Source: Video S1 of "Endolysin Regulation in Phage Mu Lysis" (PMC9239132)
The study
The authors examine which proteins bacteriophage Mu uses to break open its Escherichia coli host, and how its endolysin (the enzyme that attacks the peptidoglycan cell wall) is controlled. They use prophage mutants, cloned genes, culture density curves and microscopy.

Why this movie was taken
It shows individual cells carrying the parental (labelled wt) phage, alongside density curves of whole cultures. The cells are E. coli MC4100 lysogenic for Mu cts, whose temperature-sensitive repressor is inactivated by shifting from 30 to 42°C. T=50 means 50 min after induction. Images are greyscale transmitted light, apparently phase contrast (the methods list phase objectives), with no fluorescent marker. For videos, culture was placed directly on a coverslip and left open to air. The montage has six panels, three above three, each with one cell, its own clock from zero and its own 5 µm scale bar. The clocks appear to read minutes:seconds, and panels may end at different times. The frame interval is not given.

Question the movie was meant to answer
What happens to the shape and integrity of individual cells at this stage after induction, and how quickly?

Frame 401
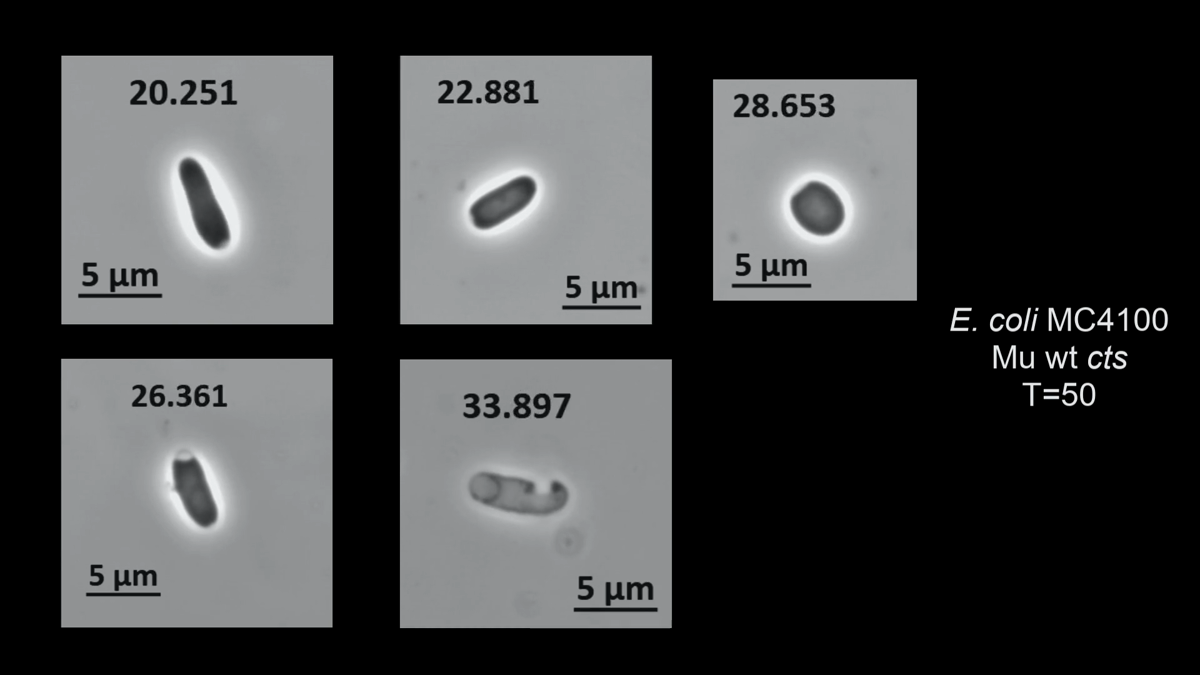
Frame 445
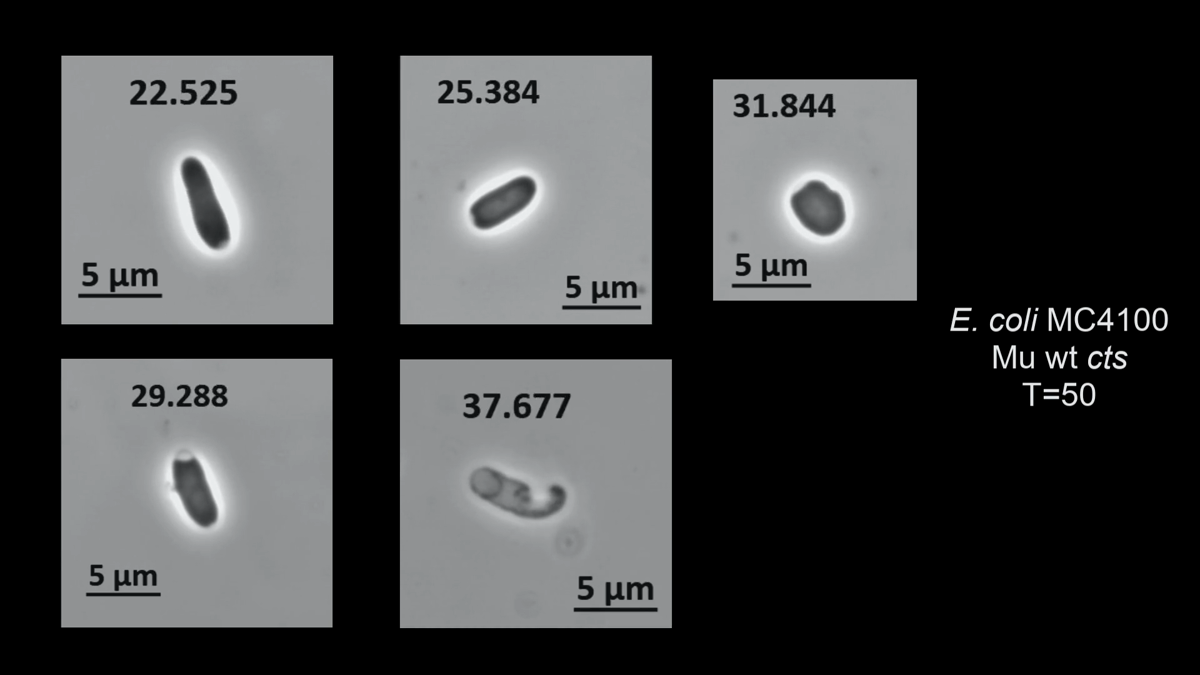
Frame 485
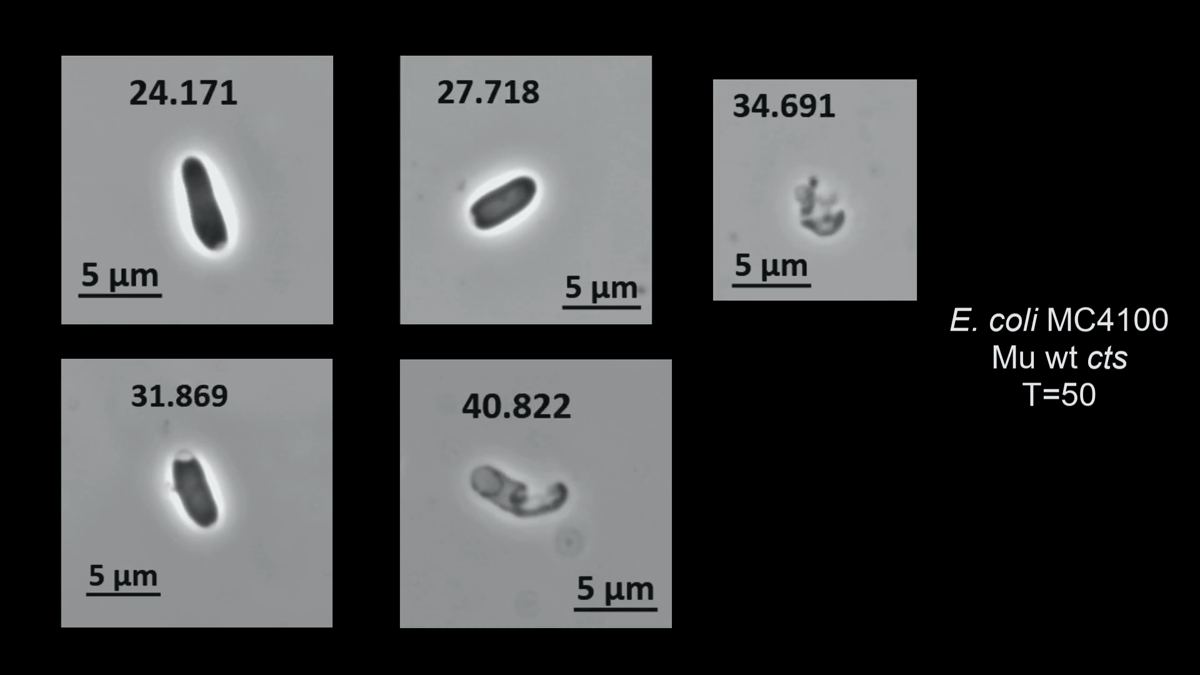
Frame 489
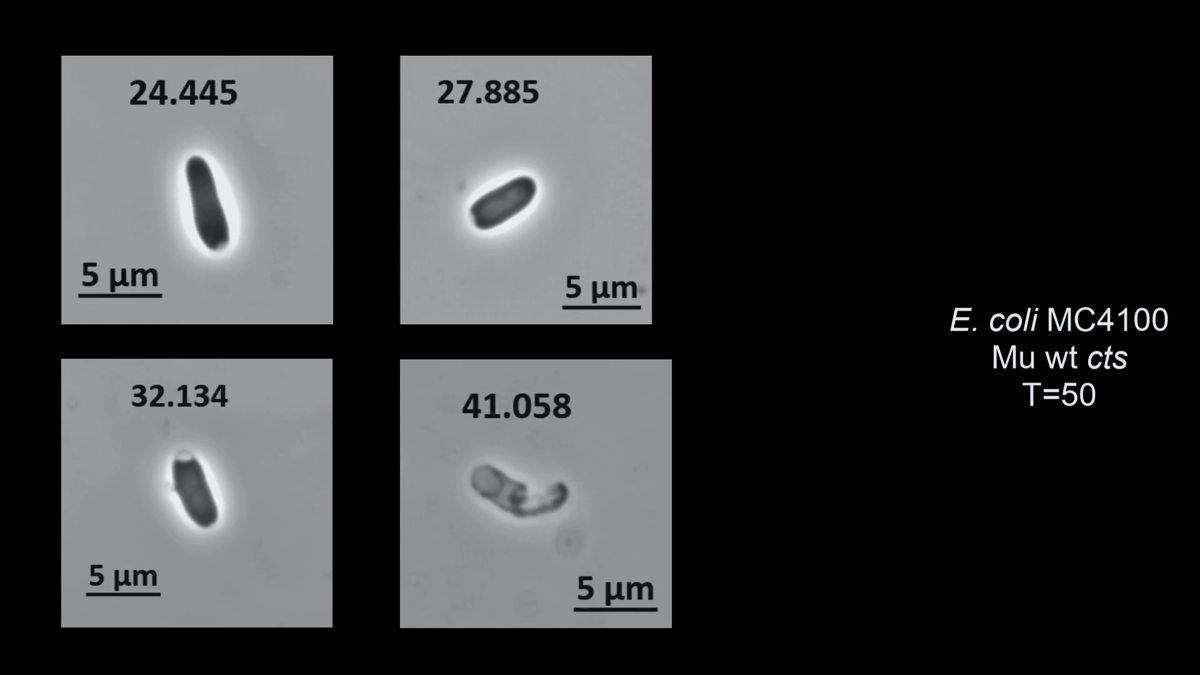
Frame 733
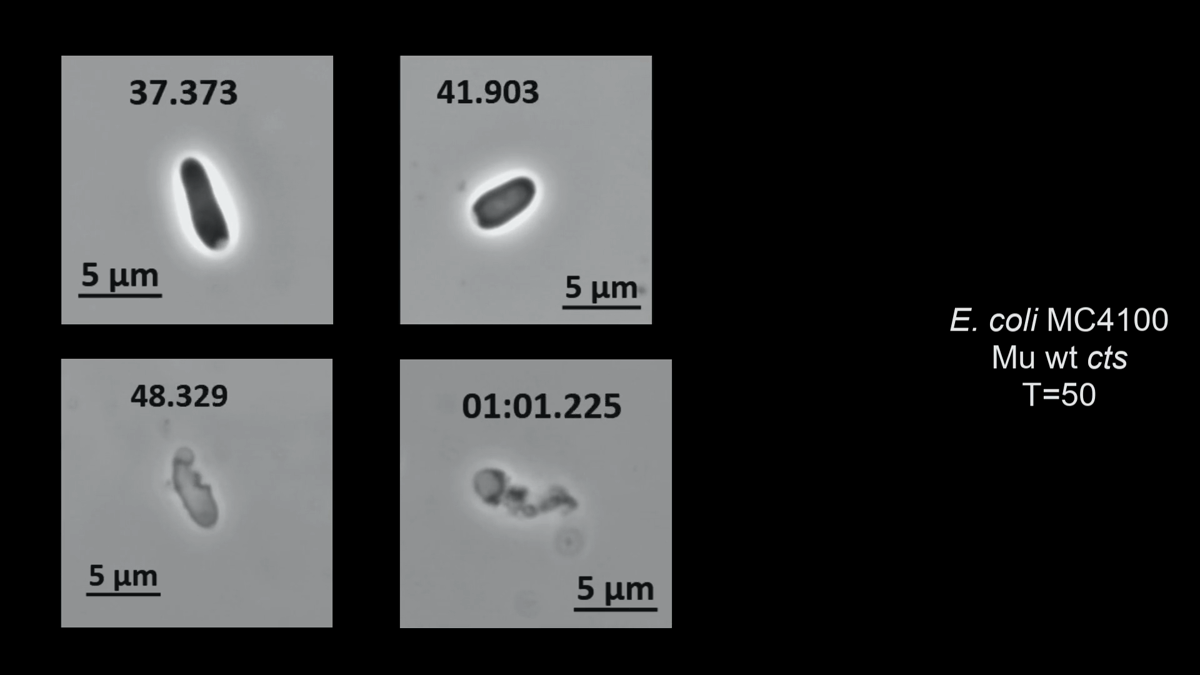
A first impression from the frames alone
The pale polar compartment survives lysis as a separate round body. Seen: when the cytoplasm empties in about a second or less, the polar compartment is not lost with it. In the lower middle cell it stays round for more than 30 s while the rest of the envelope becomes a lumpy chain. In the upper left cell it sits beside ragged remnants as a smooth sphere. The lower left cap also stays attached to its ghost until that recording ends. Established: phage lysis is usually described as disrupting the inner membrane, peptidoglycan and outer membrane together, with spanins acting on the outer membrane. Inference: this region is sealed by its own membrane and escapes the final disruption. It could be an outer-membrane bleb holding swollen periplasm, or an inner-membrane-bounded vesicle. If spanins need both membranes close together, a place where the inner membrane has pulled away could be locally protected from them. The background does not describe such a surviving body.

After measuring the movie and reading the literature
A pale polar bubble outlasts the burst cell
In three of the five phage Mu-infected bacteria that had a pale compartment at one end, it stayed behind as a smooth round body when the cell burst and the rest of its envelope crumpled or wrinkled.

Phage Mu is thought to break its host in layers: endolysin cuts the wall and spanins disrupt the outer membrane. The tests that would explain what follows, a dye for the seal, membrane markers, and spanin mutants, cannot be run on this movie. What can be asked is whether the pale polar compartment outlives the burst.

It does in three of the five cells that had one. The lower-middle cell opens at mid-side; its compartment stays about 2 um wide for about 34 s, bounded by its own dark arc, while the ghost shrinks to a string of lumps. The upper-left cap becomes a free-standing sphere of about 1.7 um, though it is followed for only about 5 s. The lower-left cap is shallow and rounds into a 1.2 um ball, lasting about 41 s. Followed through each kept frame of the burst, the body stays at or close to the old cap's site in these three, though the fits are weaker while the halo is strong.

Two cells limit the claim. In the lower-right cell a round body is present afterwards, but it is absent for one kept frame and returns displaced, so it could be a new vesicle. In the upper-middle cell the late, shallow polar notch itself tears. The upper-right cell had no compartment and leaves no comparable sphere.

Circles of the same size placed elsewhere on the same debris never matched the body, in seven of seven frames from four cells, although the margin was narrow in the lower-left cell (1.00 against 0.92, and 0.99 against 0.94). The interiors are darker than their surroundings, but halo inflates this, and in the lower-middle cell the body is barely darker than the open ghost. That does not prove a seal.

I favour a swollen periplasmic pocket that stays closed or nearly so. A similar pale crescent appears in one of the paper's spanin-defective spheres. Protection from spanins is untested; a region without turgor could simply be spared.

In the passages and figures examined, the paper does not describe this. The kind of event is known: in lambda, phase-light bays precede lysis and vesicles are marked after it; in T4 and T7, membranes may separate before lysis, and fragments form lasting vesicles. What is left as new is continuity between the earlier compartment and the later body, in three of five Mu cells from one chosen montage. Frequency in the population cannot be judged.

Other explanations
1. New vesicle annealed from membrane during the burst. About 20% as the general explanation, and the leading rival for lower right. For: vesicles form this way after T4/T7 and pyocin-endolysin lysis; lower right vanishes then reappears displaced. Against: 3 cells show continuity with the old cap.
2. Open cup of collapsed outer membrane or wall, not sealed. About 13%. For: no seal test; lower-middle interior barely darker than the open lumen; smooth ghost ends score up to 0.88-0.94. Against: upper left is a free-standing circle; lower left rounds up after losing cell support.
3. Inner-membrane-bounded vesicle within the bay. About 5%. For: the lower-middle inner boundary bulges into the cytoplasm. Not separable here from the main explanation.
4. Optical or splice artefact. Under 2%. For: near-identical neighbouring frames exist (56 pairs upper left, 11 lower left, 0-2 elsewhere) and the halo alters apparent brightness. Against: bodies persist after the halo fades and move with the debris.

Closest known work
Nearest: PMC10865782 (opened), lambda holin study. Phase-light spots like plasmolysis bays accompany holin rafts in 33 of 46 cells before lysis; rafts are mostly polar; the Fig 5 legend marks 'Vesicles generated after lysis'. Same: pale bay before, vesicle after, induced E. coli lysogen. Differs: lambda uses a holin, Mu reportedly has none; the passages do not say that the vesicle is the surviving bay. I could not view its figure or movies, which may show this.
PMC8289217 (opened): T4/T7. Membrane fragments form circular vesicles that persist; inner and outer membrane separation is sometimes seen before lysis. Differs: vesicles described as annealed fragments.
PMC4834629 (opened): Pseudomonas explosive lysis; vesicles from shattered membrane.
PMC12642591 (opened): N4, SAR endolysin; cells contract from the poles before rapid lysis; no surviving body in the passages read.
PMC8386018 (abstract only): tip plasmolysis giving outer membrane vesicles in mutants without phage.
Left as new: direct continuity between the pre-lysis compartment and the post-lysis body, in 3 of 5 Mu cells.

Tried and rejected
A dark-rim closure score shrank to its smallest allowed circle and scored the torn upper-middle stump as high as true spheres; dropped. Replaced by the outer-edge fit with opposite-pole controls and a same-ghost null. Two 'blank' controls fell on the scale bar or text and are void. Early lower-left fits wandered into the ghost; the lower-right diameter sat near the fit limit. Interior darkness as proof of sealing was rejected: it depends on halo and on which background is used. Continuity of the lower-right body was tested and failed at frame 377. Pre-lysis size was not relied on because halo hides the outer edge.

